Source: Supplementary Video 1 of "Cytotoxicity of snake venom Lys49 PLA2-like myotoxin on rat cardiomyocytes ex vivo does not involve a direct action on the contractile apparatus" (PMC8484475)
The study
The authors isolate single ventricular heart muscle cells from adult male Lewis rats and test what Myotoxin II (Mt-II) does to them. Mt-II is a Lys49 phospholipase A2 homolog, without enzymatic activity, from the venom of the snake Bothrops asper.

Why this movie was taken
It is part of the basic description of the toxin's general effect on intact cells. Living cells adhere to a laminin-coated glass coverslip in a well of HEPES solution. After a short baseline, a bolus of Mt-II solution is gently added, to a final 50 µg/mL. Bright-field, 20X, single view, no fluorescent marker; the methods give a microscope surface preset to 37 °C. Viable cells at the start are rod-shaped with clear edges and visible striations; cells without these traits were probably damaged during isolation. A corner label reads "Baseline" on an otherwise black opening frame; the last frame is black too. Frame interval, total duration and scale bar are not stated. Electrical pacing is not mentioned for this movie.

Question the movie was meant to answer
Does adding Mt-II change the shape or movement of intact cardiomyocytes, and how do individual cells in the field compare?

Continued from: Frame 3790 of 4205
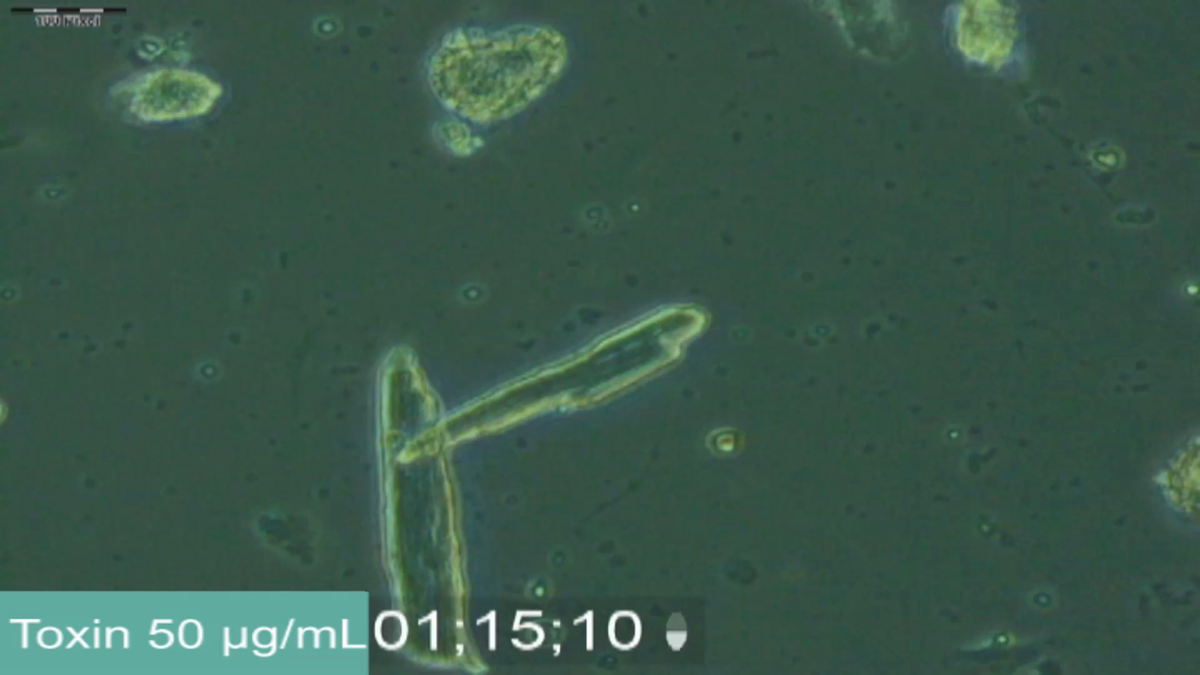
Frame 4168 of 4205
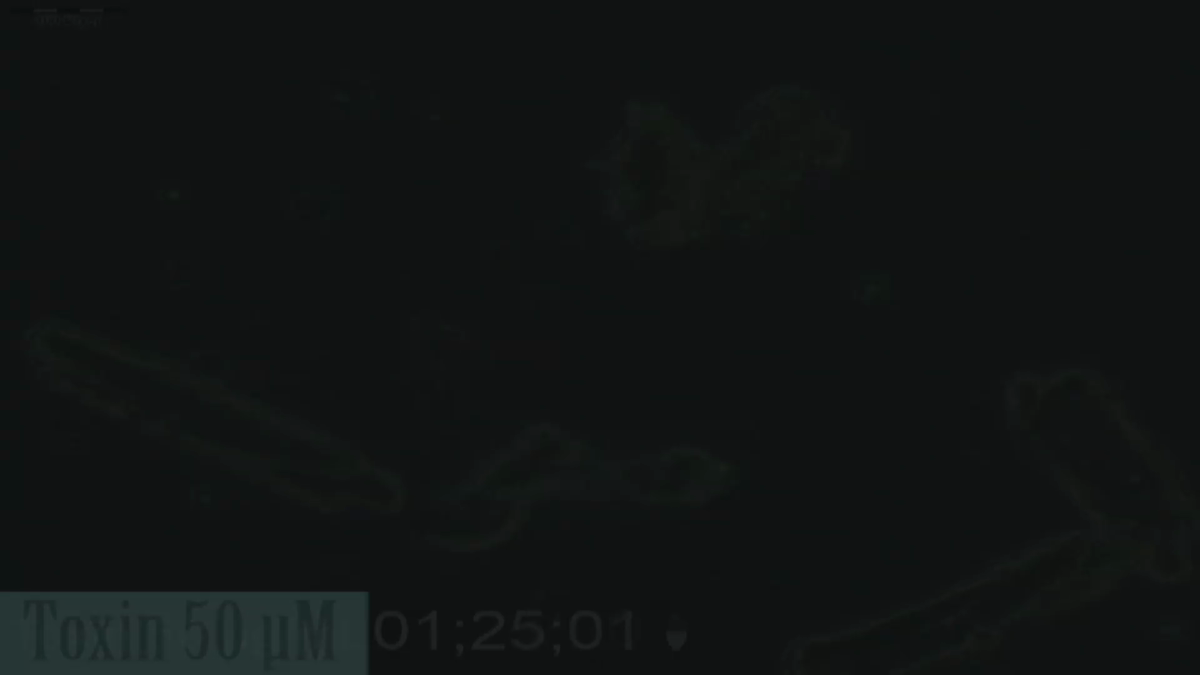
The two crossing cardiomyocytes go on twitching under Mt-II for about three more clock seconds, each at its own rhythm and without lasting collapse, until a further field replaces them. There, at about a minute and twenty-two seconds, at least three myocytes are still elongated: one tapers to a narrow tip, and two meet near their ends. The tapering rod draws in each end slightly, at different moments, and lets go again, as small local contractions would do; the meeting pair shows no movement in this short view. A bent, crumpled cell and two touching granular bodies with lobed edges look hypercontracted or torn, but they have no baseline. None of these collapses further before the final fade, so the disappearing outlines are not lysis.

Across the movie, one quiet rod began twitching and collapsed progressively after toxin, other rods twitched and stayed long, and the wider one barely moved. Mt-II probably triggers calcium overload unevenly, but without a toxin-free control this is not proven. The fading label reads 50 µM, which conflicts with the stated 50 µg/mL, only a few micromolar for a protein this small.

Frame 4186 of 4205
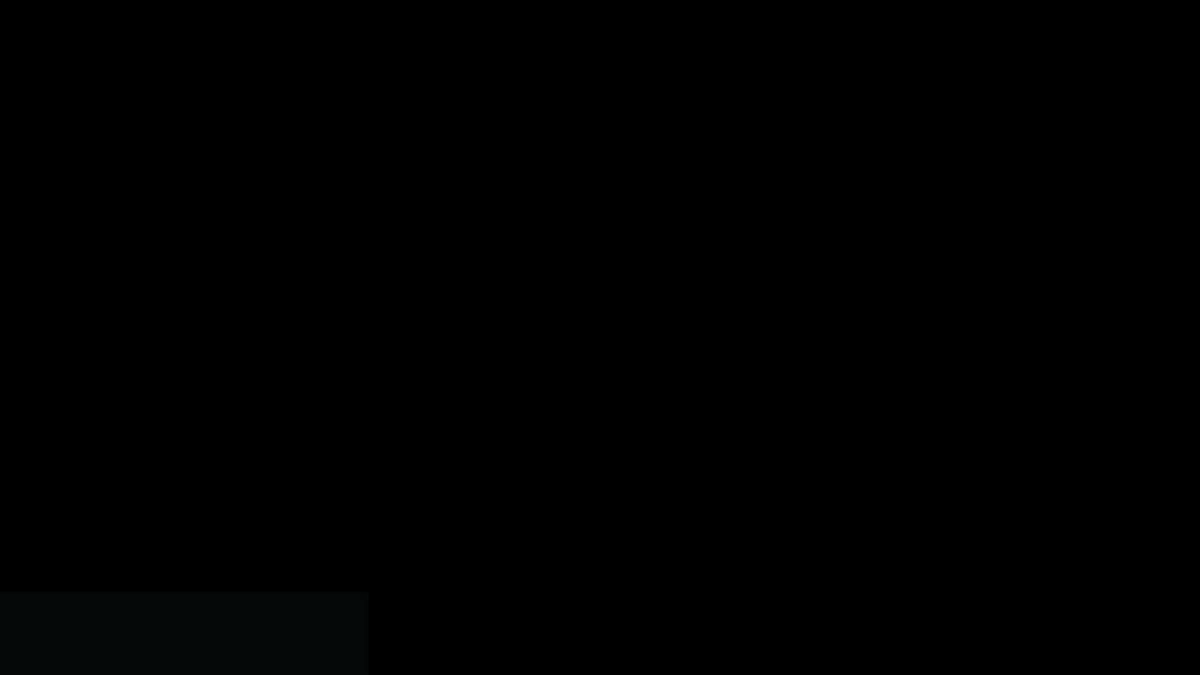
The cardiomyocytes give no further evidence about their response to Mt-II, because the movie fades to black just after a clock reading of a minute and twenty-five seconds. While their outlines can still be traced, the elongated myocytes keep their length and position and the two touching granular bodies stay compact. All of them dim together with the clock and label, so this is the end of the recording, not lysis.

The fate of the elongated cells is therefore unknown. Their sarcolemma may have stayed tight enough for SERCA and the sodium-calcium exchanger to keep calcium low, or they may have been leaking slowly and contracted later. Longer tracking of the same cells with a calcium or membrane-permeability dye, beside a toxin-free bolus, would separate resistance from delay. It would also test whether the one collapse followed from baseline was caused by Mt-II.

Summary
Cardiomyocytes stay long because the sarcolemma, SERCA and the sodium-calcium exchanger keep cytosolic calcium low and ATP lets crossbridges detach. At baseline three rods held their length; one of them twitched once, and two cells at the field's edges twitched repeatedly. From about 5–6 s on the toxin clock, the narrower rod, quiet until then, drew in one end and began to twitch three or more times per clock second. Each relaxation was incomplete, so it became a flared rod by 11 s and a granular wedge by 26 s, well over a third shorter than at 11 s. It crept on to about 33 s, ending at less than half its original length and still twitching. This fits calcium waves on top of rising resting calcium, probably from leak across a damaged membrane; calcium was not measured. The fourth rod twitched increasingly fast without clear lasting shortening, and the wider rod stayed long and nearly still. Later fields, to about 85 s, mixed twitching rods, still rods and motionless granular cells; one squarish cell narrowed slowly. Field changes make the clock an uncertain measure of exposure.

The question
The movie answers partly. After Mt-II, one cell followed from baseline changed both movement and shape: a quiet rod became a rapidly twitching, irreversibly shortened wedge (frames 541, 1072, 1315, 1882, 2260, 2683). Neighbours differed and were out of step: the fourth rod twitched at its own rhythm, and the wider rod did not contract measurably, its swing near frame 1351 being passive. In later fields, long rods were often twitching (frames 2953, 3232, 3790), so an elongated outline does not mean an unaffected cell. Some cells twitched before toxin, those fields lack baselines, and there is no toxin-free bolus, so the movie can prove neither causation nor the fraction affected. Whether the remaining rods finally collapse is not shown.

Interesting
1. Twitching and lasting shortening ran together for over 20 s. Rat heart cells permeabilised with saponin show high-frequency calcium waves with out-of-step oscillatory contractions (PMC9842683), so a leaky sarcolemma with a working sarcoplasmic reticulum could explain both. The twitching is certain and the cause a guess. A calcium dye, with and without ryanodine or external calcium, would test it; rates could be higher than seen because sampling was coarse.

2. The collapsed wedge still contracted and partly relaxed, so rigor did not hold the whole cell. Sarcomeres might be structurally wrecked at one end while others still cycle. I am fairly confident of the movement. In the paper's companion recording with the myosin inhibitor AmBleb, two toxin-exposed cells keep a rod form, which supports crossbridge force as the driver. An ATP sensor would show when rigor begins.

3. Contracture started at one end, and the opposite tip began to join the twitches only some seconds later. This could mean focal membrane injury with overload spreading from it, or unequal grip on laminin. The polarity is clear and the reason is not. Imaging labelled Mt-II with a calcium dye, plus a dye that enters leaky cells, would show where binding and leak begin and whether the still rods leak silently.

